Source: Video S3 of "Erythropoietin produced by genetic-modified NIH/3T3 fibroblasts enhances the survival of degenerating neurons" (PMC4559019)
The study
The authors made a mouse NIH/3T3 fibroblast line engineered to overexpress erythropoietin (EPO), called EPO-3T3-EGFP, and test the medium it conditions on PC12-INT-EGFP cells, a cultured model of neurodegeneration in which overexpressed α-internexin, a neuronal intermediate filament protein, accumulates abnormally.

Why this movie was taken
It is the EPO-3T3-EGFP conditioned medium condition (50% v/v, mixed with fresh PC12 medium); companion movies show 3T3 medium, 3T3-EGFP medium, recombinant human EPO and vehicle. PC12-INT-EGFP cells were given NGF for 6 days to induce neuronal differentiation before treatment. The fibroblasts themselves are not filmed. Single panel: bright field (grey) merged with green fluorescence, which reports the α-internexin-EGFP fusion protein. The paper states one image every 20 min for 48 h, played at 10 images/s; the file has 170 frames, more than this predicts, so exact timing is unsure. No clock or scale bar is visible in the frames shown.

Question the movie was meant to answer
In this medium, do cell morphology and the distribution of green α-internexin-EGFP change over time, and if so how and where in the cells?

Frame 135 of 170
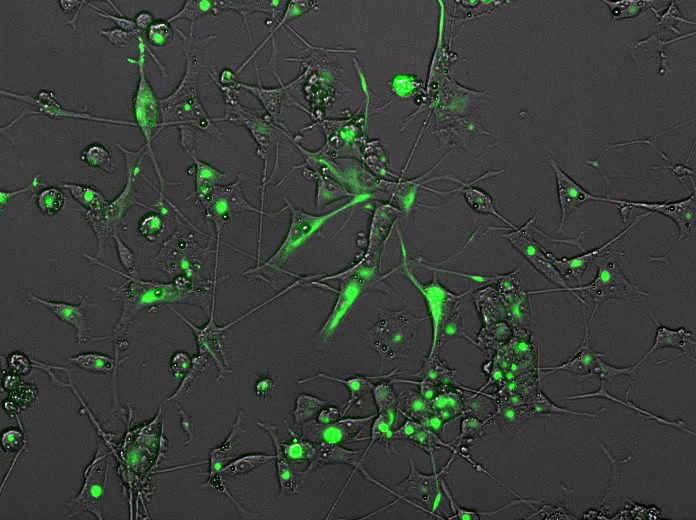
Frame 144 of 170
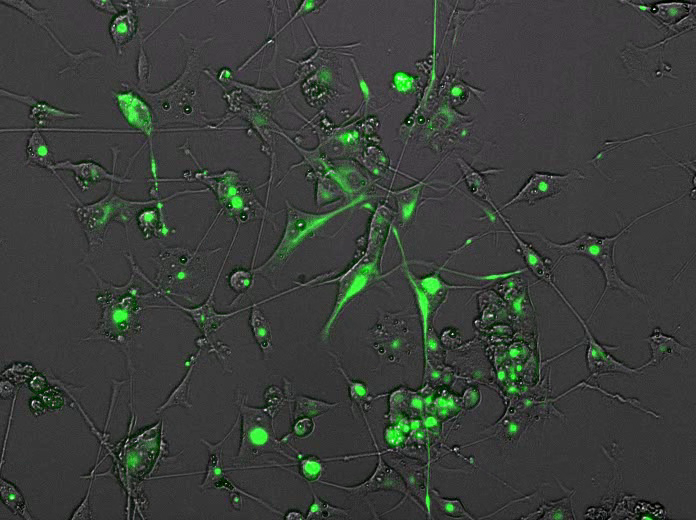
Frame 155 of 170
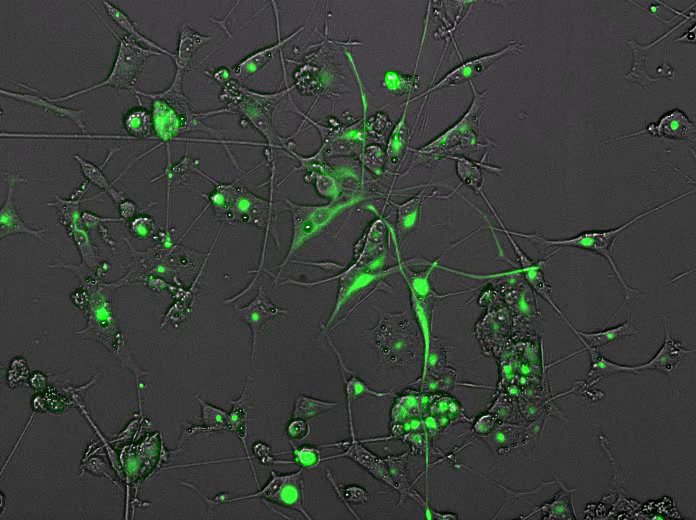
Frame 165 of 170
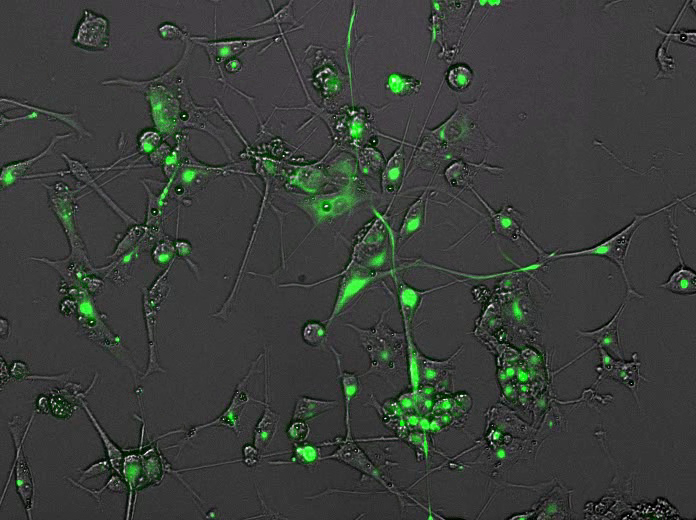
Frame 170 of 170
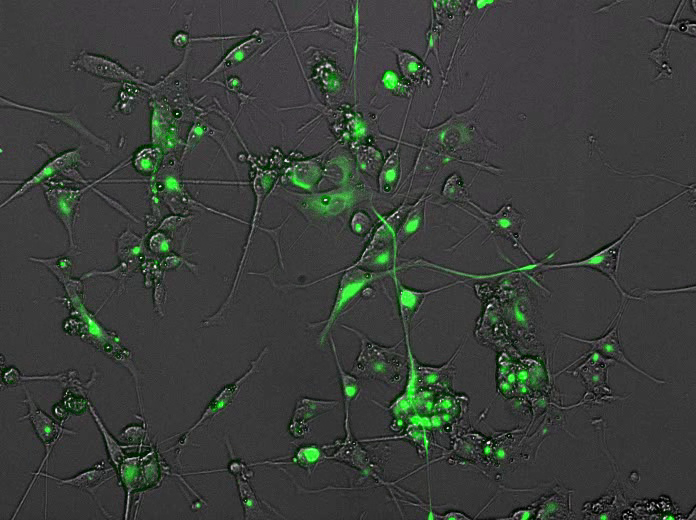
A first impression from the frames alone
A spindle-shaped α-internexin swelling slides along a process as a unit, leaving its rounded neighbour almost in place. The band shortens to a swelling that moves down to the clump in about ten frames, with a dim neck behind it, a widened outline and dark droplets moving along. The rounded mass above keeps its shape. Inference: this looks like soma translocation along a pre-formed process, as in migrating neurons, or a large bolus carried in the neurite. Either would mimic net delivery of α-internexin into a neurite in a still-image analysis.

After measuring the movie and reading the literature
A glowing nerve-like cell slides along its process
In one event, a bright swelling glides down a thread late in this movie; it belongs to a second cell rather than to the round cell above it, and is probably, though without a nuclear stain not provably, that cell's body on the move.

The deciding tests, a nuclear marker and an unsaturated channel, do not exist in this movie, so what follows is one event (n = 1) followed by shape and position.

Late in the EPO-medium movie a bright alpha-internexin-EGFP swelling slides down a process to a clump. This is real. Its rear edge moves from row 302 to 354 between frames 156 and 164, about 6.5 px per frame; its length falls from 76 to 39 px; and it keeps about 88-100% of its frame-158 signal to frame 166. The process behind it becomes very dim and dark droplets travel at its rear. Drift is at most 1.4 px over three frames and no frames repeat. The rounded neighbour is not quite still: it shifts by about 15 px and loses 11% of its thresholded signal by frame 164.

The swelling did not come out of that neighbour. Two bodies are present from frame 1, separate at frame 60, touching from about frame 88 and clearly separate at 122. Through the contact, the left body keeps its upper process and passes below the round one. They are neighbours, not daughters; the division at frame 45 is another cell. Because both have similar signal afterwards, identity rests on shape and attachment.

Whether the whole cell body moves, or only its filament-rich cytoplasm, is inference. Moving droplets favour the body. Against it, the swelling is only 8-10 px wide, no nucleus is visible, and a grey area under the round mass could have held one. I put the body at 70% and a bolus at 20%.

Comparison helps but is not a count. In 3 of 4 companion movies I found one hand-picked sliding body each: 3T3 medium, where a body 15-19 px wide moves 144 px in 11 frames along a green process, 3T3-EGFP medium and hrEPO. None was seen in sparsely sampled vehicle. The behaviour therefore does not require EPO; its frequency was not compared.

The paper describes transport of disaggregated protein into neurites, absent in its controls. The passages read do not describe body movement. Figure S3, drawn from this experiment, could not be displayed. One green process at frame 1 of the 3T3 movie qualifies that contrast only.

Somal translocation is known in cultured neurons and swellings precede nuclear movement in cortical ones. Only the PC12 setting is left as new. The value is a caution for reading still images.

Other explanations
1. A's perinuclear filament mass or bolus moves into the neurite while A's nucleus stays near B (about 20%). For: narrow swelling, no visible nucleus, grey triangle under B. Against: droplets move too and the grey area shrinks as the swelling leaves (by eye). Not excluded.
2. Cargo exported from round cell B (about 5%). For: B loses 11% of thresholded signal during the slide. Against: the swelling's signal does not rise over frames 158-166, and it continues a second body followed since frame 1.
3. Passive pulling or recoil moves A (about 5%). The rear edge starts gradually, 4-6 px per frame over 154-158, with no sudden release, which speaks against recoil; no force was measured.
4. Artefact: drift, focus or splice (below 1%).

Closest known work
Nearest opened: PMC3062553 (passages): SVZa neurons migrating in culture show somal translocation, mean 14.5 um/h before drug. Same: cell body moves along a process. Differs: cell type; no pixel size here to compare speed.
PMC5532600 (passages): review; a swelling forms in the leading process and the nucleus moves into it. Same: swelling and stepwise movement. Differs: cortical neurons, nucleus followed.
PMC3428284 (passages): same PC12 line, imaged at 0, 6 and 12 h; no motility in the passages read.
PMC4559019 (source; passages): transport into neurites, not body movement.
Left as new: only the setting, an alpha-internexin-EGFP-loaded NGF-treated PC12 cell. Two targeted searches and one on other cultures returned no direct match among the titles; this does not show that none exists.

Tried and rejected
Drift and repeated frames as cause. Daughters of a division. Export from B. A nuclear shadow in the swelling: none seen, but green is clipped and the same check shows no clear nucleus in B, so it is uninformative. Withdrawn from my first draft: a release-like jump of the rear edge at 155-156; threshold 120 shows a gradual start. Withdrawn: that B's signal was unchanged; it fell 11-17%. My ridge profile jumps to neighbouring dots at frames 143-157, so positions come from segmentation. Linking the growth cone and second swelling below the clump to A: cannot be followed through the clump. Whether the process was formed in advance is seen only down to the clump.

